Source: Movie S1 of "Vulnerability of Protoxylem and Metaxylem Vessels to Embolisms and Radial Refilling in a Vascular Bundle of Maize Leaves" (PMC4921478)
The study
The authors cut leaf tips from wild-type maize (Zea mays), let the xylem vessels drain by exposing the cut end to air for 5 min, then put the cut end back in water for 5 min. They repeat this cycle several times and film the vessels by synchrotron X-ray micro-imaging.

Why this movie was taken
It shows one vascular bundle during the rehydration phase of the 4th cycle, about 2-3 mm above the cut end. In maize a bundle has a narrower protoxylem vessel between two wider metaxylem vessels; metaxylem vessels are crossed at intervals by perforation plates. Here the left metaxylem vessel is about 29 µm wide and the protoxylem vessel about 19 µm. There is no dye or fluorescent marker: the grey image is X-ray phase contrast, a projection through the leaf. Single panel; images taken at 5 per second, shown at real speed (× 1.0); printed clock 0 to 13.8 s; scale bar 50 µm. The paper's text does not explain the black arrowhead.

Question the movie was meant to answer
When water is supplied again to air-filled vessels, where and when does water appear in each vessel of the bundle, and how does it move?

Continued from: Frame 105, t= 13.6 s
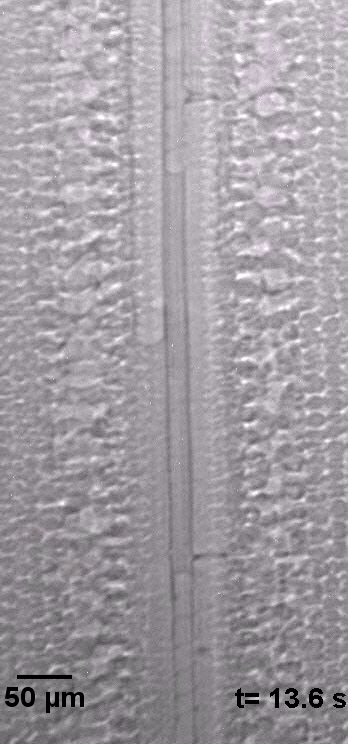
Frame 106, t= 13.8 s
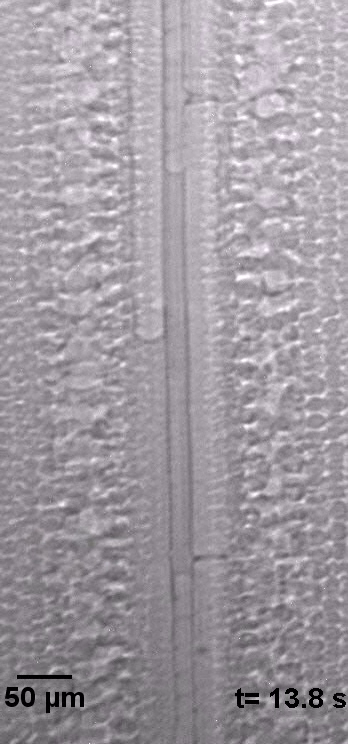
The two vessels separate in this last step: the left metaxylem keeps refilling while the protoxylem pauses. The metaxylem meniscus climbs about 4 µm in 0.2 s, roughly 20 µm/s or 13 pL/s, and gas still bulges into the water as a rounded dome. Neither end of the protoxylem's water column moves by a measurable amount, so at least this step depends on local wall pinning or each vessel's own supply, rather than a shared pulse or missed time.

The left metaxylem has now filled about 195 µm beyond its perforation plate. Without the breakthrough burst it has averaged about 17 µm/s there, roughly half its 35 µm/s approach to the plate. The plate delayed the front and released it in a burst, but filling beyond is slower; a longer water path or gas compressing ahead might explain that, and one vessel cannot say.

The protoxylem's column, about 365 µm long with gas at both ends, still fits sideways entry. Its top leads the left front by some 155 µm. Its source is not shown: the right metaxylem, whose pale lumen and distinct plates look gas-filled, never shows a moving front, while the left vessel's water, the walls and xylem parenchyma remain candidates. Neither air-filled vessel finishes refilling here.

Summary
Maize xylem vessels are dead, wettable tubes; water refills them by displacing gas, and wall sculpture and perforation plates can catch the moving interface. The left metaxylem starts with gas above water (0 s). Its meniscus climbs about 80 µm in uneven steps, reaches the perforation plate at 2.4 s and stays there until about 4.8 s. It passes the plate in a burst by 5.0 s, then rises more slowly, ending about 195 µm beyond the plate at 13.8 s.

During the arrest, water appears in the neighbouring protoxylem. A thin strip about 30 µm tall darkens on its wall toward the right metaxylem from about 3.2 s and thickens until 4.0 s. Between 4.0 and 4.2 s it gives way to a column of water across the lumen, nearly 100 µm long, with gas beyond both ends. The lower end then creeps down only about 15 µm while the top rises, lengthening the column to about 220 µm at 8.2 s and 365 µm at 13.8 s. Water must therefore be added, probably through walls or pits. The right metaxylem shows no moving front, and neither refilling vessel fills completely.

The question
The movie answers much of it. In the left metaxylem, water rises from the cut-end side as a continuous front, halts at the plate and then crosses it (0, 2.4, 4.8 and 5.0 s). In the protoxylem, no front climbs into view: water first gathers on one wall beside the halted front (3.2-4.0 s), bridges the lumen (4.2 s) and spreads mainly upward (to 13.8 s). That order makes sideways entry the best reading, and it starts before the left vessel is released. The crossing itself is not seen, and invisibly thin wall films from below remain possible. The source is also open. The right metaxylem borders the wetted wall, but its lumen is as pale as the left vessel's gas and its plates stay distinct, so it probably holds gas; the left vessel's water, the walls and xylem parenchyma are other candidates.

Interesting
1. The plate acts as a temporary barrier, and the protoxylem starts filling while it holds. The meniscus probably pins until pressure builds. Model channels show such a stop, pressure rise and acceleration at a mesh, and it has been conjectured that the raised pressure drives water sideways (PMC6331423). The arrest and the order of events are certain here; the pressure link is a guess from one plate. Another movie of the same study also shows a front stopping at plates and jumping on. Measuring many plates at different supply pressures would test it.

2. The protoxylem seems to fill by a wall film that snaps into a plug. The plug's lower end stays almost fixed, stranding gas below. Another movie of the study shows the same pattern: a gas column splits partway along a vessel, and one end of the new water column then grows while the other hardly moves. I am confident of the film and plug, less so of the entry route. Tomography plus an X-ray-dense tracer could identify source and route.

3. Both fronts often surge together, several times about 1.6 s apart, including at the plate breakthrough; the left front's early jumps (0-0.2 and 1.6-1.8 s) fit the same beat. Missing images could explain this, but the protoxylem front decelerates after several surges, other surges fall off the beat, and I found no such rhythm in the steady climbs of another movie of the study. Shared supply pulses are the alternative. My confidence is low. Raw image timestamps and a pressure sensor at the cut end would decide.

